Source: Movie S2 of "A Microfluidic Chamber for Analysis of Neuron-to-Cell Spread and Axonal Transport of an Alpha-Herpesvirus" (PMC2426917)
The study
The authors grow rat embryonic sympathetic neurons (superior cervical ganglia) in a two-compartment chamber. Axons pass from the cell-body compartment to the axonal compartment through microgrooves 10 µm wide and 450 µm long. They use it to study spread and axonal transport of pseudorabies virus (PRV).

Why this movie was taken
To follow virus components in living axons during viral egress. Cell bodies were infected with PRV181, which carries two fluorescent fusions: mRFP-VP26 (red, capsid) and GFP-VP22 (green, outer tegument). Overlap of the two appears yellow. Axons inside the microgrooves were imaged at 11–14 h postinfection on a Leica SP5 confocal (63x), both colours simultaneously, at 4 frames/s; a median filter was applied afterwards. Single panel, a narrow horizontal strip. No detector cells were plated. No clock, scale bar or direction label is visible in the frames supplied, so which end faces the cell bodies is unsure.

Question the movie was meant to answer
How do puncta carrying the capsid tag, the tegument tag or both move along axons, and how do they compare in brightness and motion?

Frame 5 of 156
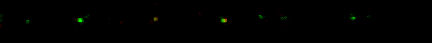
Infected sympathetic neurons are exporting newly made pseudorabies virus components along axons confined to a microgroove. The axons themselves carry no label, so only the row of puncta traces their path, and several axons may share the groove. In other work, capsids assemble in the nucleus, gain tegument and envelope on Golgi-derived membranes in the cell body, then travel outward inside vesicles pulled along microtubules by kinesin-3 motors, with the viral protein Us9 needed for axonal sorting (PMC7010296). Dynein can pull cargo back. Here mRFP-VP26 reports capsid and GFP-VP22 reports outer tegument, so the movie asks which components travel together, and how.

At this moment the axons already hold mixed cargo, as expected for egress at 11–14 h. Two prominent puncta carry both tags, consistent with capsids that have acquired tegument. In the smaller one the signals coincide; in the larger they sit side by side, which could mean neighbouring particles or motion during the scan. Most other distinct puncta show VP22 alone and vary widely in brightness, probably capsid-free light particles or tegument-bearing vesicles carrying different amounts of protein. Capsid-only signal is faint and scattered, too near background to count as particles. One frame cannot reveal which cargo is moving.

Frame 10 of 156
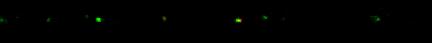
The infected axons are actively moving viral cargo, and every clearly mobile punctum travels the same way, fitting kinesin-driven transport, probably outward since this is egress, although the groove's orientation is unmarked. Over about 1.25 s, the brightest VP22-only structure advances steadily past a dim, nearly stationary VP22 punctum. They merge briefly and then separate, so this is passing rather than fusion, perhaps on different microtubules or in neighbouring axons.

Both dual-tagged particles also advance, the smaller more slowly. In the larger, VP26 stays on the leading side of VP22 throughout. Because the two signals were recorded simultaneously, this persistent offset makes motion during the scan less likely and favours cargo moving together, perhaps adjacent particles or unevenly distributed tegument. The smaller one's fluctuating tag balance is probably noise, not tegument loss.

VP22-only cargo varies most: one faint punctum runs, then stalls, while others barely move. Motors may be disengaging or meeting obstacles. Brightness alone does not predict mobility.

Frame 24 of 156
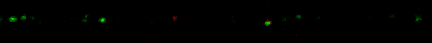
Transport continues in one direction, but each cargo keeps its own pace, suggesting independent motor engagement rather than bulk flow. Over about 3.5 s, the brightest VP22-only structure takes one short step, then nearly stops, while VP22 cargo on both sides keeps advancing. It has probably lost productive motor engagement or met a local obstacle; the groove's traffic as a whole is not blocked.

The larger dual-tagged cargo travels nearly three times as far as the smaller, running quickly at first and then slowing. Its VP26 stays at or near the leading side through this change of speed, strengthening the case for co-transport without settling whether it is one particle or two. The smaller cargo's VP22 dims and returns, so its weak signal now does not show tegument loss.

One VP22 punctum passes a dim, stationary one. Nearer the trailing end, the faint punctum that had run and stalled restarts, advances in several short runs, and has just drawn alongside the fixed punctum behind the paused bright cargo. Its stall was therefore a pause rather than lasting loss of motors. A bright VP22-only cargo also enters rapidly from the trailing end, showing continued supply.

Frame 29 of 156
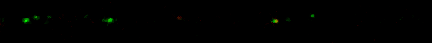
The axon's cargo keeps moving the same way in individual runs and pauses, and the larger dual-tagged structure now looks less like a single particle. Its VP26-bearing part, which also carries some VP22, pulls ahead of the brighter VP22 part; the gap widens while the rear part hesitates, then closes as the rear catches up. This probably represents a tegumented capsid beside a VP22-only cargo, each with its own motors, so the persistent offset noted earlier was weaker evidence for co-transport than I suggested. A stretched shared vesicle remains possible.

The VP22 punctum that drew alongside the fixed one leaves it behind and reaches the bright, nearly stopped VP22 cargo. They merge, then a bright body steps forward with dimmer signal trailing. The paused cargo has probably re-engaged its motors, though contact need not have triggered this.

Near the trailing end, the newly entered bright VP22 cargo closes on its neighbour while the latter slows, but the gap reopens. The smaller dual-tagged particle only creeps forward.

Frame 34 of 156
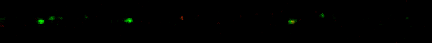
The bright VP22-only cargo that had paused is now in a sustained run, which supports motor re-engagement. It advances in every frame, slightly faster toward the end, with dimmer VP22 trailing it. The punctum that merged with it has not separated, so the two are either travelling together or still overlapping in neighbouring tracks.

The larger dual-tagged cargo advances almost as far and closes on a slower, dim VP22 punctum ahead. By the end VP22 lies on both sides of VP26, so the capsid signal no longer marks the leading edge. This is probably overlap with the overtaken punctum, not tegument rearranging around the capsid.

Near the trailing end, the two VP22 cargos change pace independently: the front one runs then slows, while the rear one nearly stops then surges, so their gap opens and closes again. The smaller dual-tagged particle only creeps, its VP22 still flickering, and a dim VP22 punctum stays fixed, so the runs are not drift or bulk flow.

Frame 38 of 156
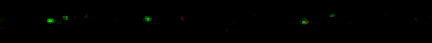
The bright VP22-only cargo keeps up its run for another second, advancing in every frame at a fairly steady pace before easing slightly at the end. Its merged partner still has not separated and the body looks more compact, so travelling together is now likelier than a brief overlap. The VP26 flecks at its edge come and go, so they are not evidence of a capsid.

The larger dual-tagged cargo also runs, then slows, and VP26 returns to the leading side. No VP22 punctum emerges clearly behind it, so my earlier reading of overlap with an overtaken punctum is unconfirmed. The VP22 punctum still ahead moves more slowly overall, narrowing the gap.

Near the trailing end, the front VP22 cargo runs while the rear one slows; their roles then begin to reverse, probably as motors engage independently. The smaller dual-tagged particle has stopped creeping, and its VP22 remains faint and variable. Its halt and the fixed VP22 punctum, amid moving cargo, suggest local tethering or inactive motors.

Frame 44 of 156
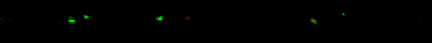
Viral cargo still moves only one way, while individual cargos trade runs for pauses, as expected if motors engage independently. The bright VP22-only cargo loses its sustained pace and slows sharply, its merged partner still unresolved. The larger dual-tagged cargo also slows, and the VP22 punctum ahead speeds up, so their gap reopens. As it slows, VP26 shifts from the leading side of VP22, through overlap, to the trailing side. This reversal favours two closely spaced cargos changing order, though a single elongated cargo turning remains possible.

Near the trailing end, the front VP22 cargo leaves dim VP22 behind, then reaches and merges with the fixed punctum. The rear cargo nearly stops, then runs and overlaps the dim signal, which next appears as a lobe moving with it. Pickup is possible, but so is chance overlap.

The smaller dual-tagged particle creeps forward again, mostly late in the interval, so its halt was a pause rather than lasting tethering.

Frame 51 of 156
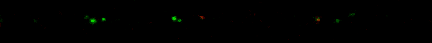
The larger dual-tagged structure has come apart into two cargos, confirming that at least two were travelling close together. A VP22-only cargo pulls steadily ahead, while the VP26-bearing one, which keeps some VP22 and is probably a tegumented capsid, only creeps. Over about 1.75 s their gap widens well beyond their former overlap, which is hard to explain by one cargo turning.

The merged VP22 body also separates: its dimmer partner runs forward, then stalls, and the bright cargo accelerates toward it. They were therefore not stably joined, contrary to my earlier preference. Close company, even during a shared run, does not prove co-packaging.

The smaller dual-tagged particle switches from creeping to a sustained advance, so its motors were probably only intermittently engaged. Near the trailing end, both VP22 cargos pass the fixed punctum, which reappears in place behind each, so its merger with the front cargo was passing rather than pickup. All clear movement remains in one direction.

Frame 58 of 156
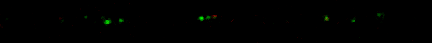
The separated cargos now stop and start independently, all still moving in one direction. The VP22-only cargo that left the larger dual-tagged structure runs for about the first second, then nearly stops, while the VP26-bearing cargo keeps creeping. Their gap stops widening but does not close, further evidence of separate motor engagement.

The bright VP22 cargo catches its stalled, dimmer partner and overlaps it briefly. The partner then darts ahead, slows, and holds a short lead. Re-engaged motors probably drive this dash; a push from behind is possible but unproven. Both close on the smaller dual-tagged particle, whose advance is easing, so the three nearly line up. Different speeds on a shared path could produce this cluster without any binding.

Near the trailing end, the front VP22 cargo runs then slows, while the rear one hesitates then accelerates. A dim lobe accompanies the rear cargo although the fixed punctum stays behind, so it is probably a small companion cargo or an uneven edge. A faint VP22 punctum follows, moving quickly.

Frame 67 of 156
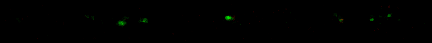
The cargos keep moving one way in independent runs, and the three near mid-groove briefly travel as a convoy. The smaller dual-tagged particle resumes its run alongside the dim VP22 partner, with the bright VP22 cargo close behind. For about a second they cover similar distances; then the dual-tagged particle slows while the bright cargo accelerates and overlaps it. The partner is lost in the crowd, so neither merger nor capsid pickup can be inferred.

Near the trailing end, the rear VP22 cargo gains on the front one, then nearly stalls as the front runs on. Its dim lobe shifts from behind to ahead, favouring a small separate cargo over an uneven edge. The faint, fast VP22 punctum passes the fixed one, outpacing brighter cargos.

Farther ahead, the VP26-bearing cargo moves more briskly, narrowing its gap until the VP22-only cargo restarts and runs ahead. Faint VP22 now trails the VP26 cargo, perhaps another companion separating. Its tag-pair may therefore still overstate what is packaged together.

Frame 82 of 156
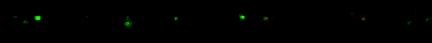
The crowded mid-groove convoy sorts itself out, again by independent runs in one direction. The smaller dual-tagged particle pulls clear of the bright VP22 cargo, which only creeps, then slows almost to a stop while the bright one picks up speed behind it. Its VP26 leaves together with some VP22, so their overlap was passing rather than capsid pickup. The VP22 stretched behind VP26 as they part may include the lost dim partner, so not all of it need be on the capsid.

Near the trailing end, a very bright VP22 cargo enters and runs fast past a dim, slow punctum, with fainter VP22 cargo following. The VP26-channel signal that travels with it is only a few percent of its VP22 signal, as in other bright VP22-only cargos, so bleed-through would explain it and no capsid is detectable. The next cargo ahead barely moves while the one beyond runs steadily, showing that the stall is local.

Farther ahead, the VP26-bearing cargo gradually slows, still followed by faint VP22, while both VP22-only cargos ahead run on. A very faint VP22 punctum lags behind them and seems to drift slightly back, perhaps by dynein, though it is close to noise. Supply therefore continues, largely as tegument without detectable capsid.

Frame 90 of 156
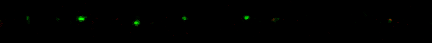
The axons keep pulling cargo one way, and motor activity changes particle by particle over about 2 s. The newly entered, very bright VP22 cargo runs at a nearly constant pace up to the fixed VP22 punctum. The dim punctum it had passed starts running too and almost matches it before stalling, so the amount of tegument signal does not set speed. Fainter VP22 cargo behind advances, then stalls.

The stalled cargo ahead restarts gradually before the bright one reaches it, so contact cannot be the cause. A faint VP22 punctum appears just ahead of it and draws away, probably its companion. The next VP22 cargo makes one short run, then almost stops.

Both mid-groove cargos creep, the smaller dual-tagged one slightly faster; its VP22 finishes ahead of VP26, perhaps a separating neighbour. Farther ahead, the VP26-bearing cargo resumes a brisk run while the faint VP22 behind it pauses, then follows. Their lag favours separate cargos, although VP26 retains some VP22, consistent with a tegumented capsid. Both VP22-only cargos ahead leave view.

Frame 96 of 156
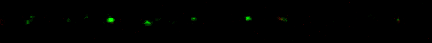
The axons keep moving viral cargo one way, with some motors sustaining runs while others fall idle. Over about 1.5 s, the very bright VP22 cargo advances almost equally in each frame. It passes the fixed VP22 punctum, which reappears in place behind it, so neither was captured. It also gains on the slower VP22 cargo ahead. Flecks of VP26 flicker over it, probably noise or bleed-through, so my "no detectable capsid" stands but does not exclude one.

A faint VP22 punctum enters even faster and catches the stalled cargo near the trailing end. That cargo resolves into two bodies, one edging forward before the newcomer arrives, so contact did not start it.

Mid-groove, the bright VP22 cargo has almost stopped. The smaller dual-tagged structure barely moves, then steps forward with VP22 still leading VP26, which favours co-transport over the separating neighbour I suggested, without settling it. The VP26-bearing cargo farthest ahead jumps, slows and stops; its varying tag balance is probably noise.

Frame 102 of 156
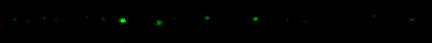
The axons keep hauling cargo one way, and the smaller dual-tagged structure now splits, so the co-transport I favoured at frame 96 looks wrong. Its VP22 runs steadily ahead while VP26 barely advances and a clear gap opens. VP26 is left with little detectable VP22, probably a paused capsid whose tegument is too dim to see or whose VP22 content is low. The two were probably neighbouring cargos, although one cargo dividing cannot be excluded.

Motors switch states along the groove. The bright mid-groove VP22 cargo stands still for about 0.75 s, then runs. The very bright cargo loses its even pace and stops gaining on the cargo ahead. A much fainter punctum runs faster than both, passing the fixed punctum, which reappears behind it.

At the trailing end, the cluster sorts into a stationary body, a slow one that speeds up, and a faint runner, probably the newcomer. Another faint VP22 punctum enters behind. The farthest VP26-bearing cargo restarts.

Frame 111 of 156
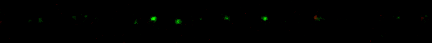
Most viral cargo still moves one way, and the capsid that was left behind now starts moving on its own. With little detectable VP22, the mid-groove VP26 punctum accelerates while the VP22 ahead slows. Within about 2 s the gap closes and they touch again, with VP22 leading. Separation and reunion strengthen the case for two independently motored cargos and show that chance encounter can mimic a dual-tagged particle. Recapture cannot be inferred from contact alone.

A faint VP22 punctum now travels the opposite way. It appears where the faint VP22 trailing the farthest VP26-bearing cargo had been, and the two part over about 2 s, one continuing forward and the other running back. That trailing signal was probably two overlapping cargos. The backward run is probably dynein-driven, so the axon can still support reverse transport.

The very bright VP22 cargo keeps running, with a brief slowing, and gains on its nearly stalled neighbour, which restarts before they meet, so contact is not the trigger. The bright mid-groove VP22 cargo slows almost to a stop. Near the trailing end, the faint entrant overlaps the stationary body, then moves on and leaves it in place. The farthest VP26-bearing cargo creeps while faint VP22 behind it gains.

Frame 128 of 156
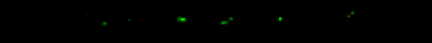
The axons keep moving most viral cargo one way, and the reunited mid-groove pair now travels together for about 4 s. VP26 and the VP22 ahead of it cover nearly the same distance, slowing in step, with their overlap varying and VP22 still leading. This makes the chance encounter I stressed at frame 111 less certain: the two may be loosely linked, or held to a similar pace on a shared track. A slight separation at the end leaves this open.

The very bright VP22 cargo gains briefly, pauses, then creeps, while its dimmer neighbour runs on, widens the gap and draws alongside a nearly stationary VP22 cargo. Two faint VP22 puncta, one much faster, catch the very bright cargo and overlap it from behind, so more tegument again does not mean faster transport. Overlap alone does not show fusion.

Far ahead, faint VP22 reaches the creeping VP26-bearing cargo, where the two become indistinguishable before disappearing near the field's edge. The faint VP22 punctum running backward continues more slowly for about 1.5 s, then is lost ahead of the approaching mid-groove pair.

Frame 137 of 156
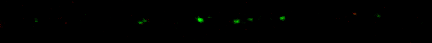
The axons keep moving cargo one way, and the mid-groove pair separates again, weakening the loose link I suggested at frame 128. Over about 2.25 s its VP22 runs ahead throughout, while VP26 waits, makes one short advance and stops; the gap becomes much wider than before. VP26 keeps weak, flickering VP22 of its own, in nearly the same proportion as early in the movie, when this particle travelled without a close neighbour. It is therefore probably a tegumented capsid that carries little VP22, not one stripped of tegument, and it had matched a neighbour's pace on a shared track.

The very bright VP22 cargo leaves its creep for about a second of running, then slows. Its trailing VP22 disappears and faint VP22 emerges ahead, probably one of the puncta that had overlapped it, now passing.

Of the two VP22 cargos just drawn alongside, the dimmer leads off while the brighter nearly stalls, then restarts unaided. Near the trailing end, a VP22 cargo accelerates and catches a slowing one, whereas the bright mid-groove cargo and the fixed punctum barely move. Motor engagement therefore still looks local to each cargo.

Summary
Infected sympathetic neurons export newly made PRV components along axons. In other work, vesicles carry them on microtubules, driven by kinesin-3 (PMC7010296). Over about 39 s (4 frames/s), nearly all clear movement ran one way, probably outward, though the groove's orientation is unmarked. A faint VP22 punctum ran the opposite way at about 26–29 s. Each cargo ran, slowed and paused on its own schedule, which argues against bulk flow and suggests local motor engagement.

By 7–9 s the brightest early VP22 cargo had gone from a near stop to a sustained run. At 11–13 s the larger dual-tagged structure separated into a VP22-only cargo and a slower VP26-bearing cargo that kept some VP22. New VP22 cargo kept entering, including a very bright one at about 19 s. The smaller dual-tagged structure separated from VP22 at about 25 s, was rejoined by 28 s, travelled with it for about 4 s, then parted again by 34 s, with weak VP22 left on the capsid. In the last 5 s that capsid restarted alone, the very bright VP22 cargo stalled, and a new VP26-bearing cargo entered and was overtaken by VP22. A dim VP22 punctum stayed fixed as others passed.

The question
The movie answers this partly. VP22-only puncta were most numerous, ranged most in brightness, and both ran and stalled (frames 5, 58, 96, 137). Few puncta carried VP26. The farthest VP26-bearing cargo kept VP22 at a steady ratio to VP26 while moving (51–108), consistent with a tegumented capsid. The other was mostly VP26 from the start and had nearly the same VP22 share when alone at the end (131–156), so it did not lose its tegument. Averaged over their tracks, these two moved about as fast as the slowest of six well-tracked VP22-only cargos; the fastest was about 1.6 times quicker. Brightness did not predict speed: faint VP22 puncta outran very bright ones (96–128). Apparent dual-tagged structures could separate (51, 102, 137), so overlap overstates co-packaging. Too few capsids, no scale and flickering dim signals prevent a reliable comparison between classes.

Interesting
1. VP26 and VP22 cargos met, matched pace and parted (frames 102–137). Shared tracks or weak tethering could explain this. I am confident they separated, but unsure why. Faster super-resolution imaging with a membrane marker, or correlative electron microscopy, could show whether they share a vesicle.

2. No bright cargo reversed, but one faint VP22 punctum moved backward for about 3.5 s (frames 103–117), and another may have drifted back near the noise limit (67–83). In the companion movie a capsid punctum without detectable VP22 also moved opposite to a dual-tagged one. In other work newly made PRV particles appeared to move only outward, and losing gI brought more retrograde motion (PMC7010296). The exception here may be a VP22-bearing vesicle or fragment rather than a virion. I am fairly confident it moved, not what it is. Longer kymographs with a membrane marker and dynein inhibition, in grooves of known orientation, would test it.

3. One VP22 punctum stayed in place while cargos passed it, still detectable but dimmer at the end (frames 5–150). It could be a docked vesicle, tegument at an axonal exit site, or stalled cargo on another track or in another axon. I am confident it stayed, but not what it is. Microtubule, lysosome and pH-sensitive exocytosis markers, with single-axon grooves, could distinguish these.

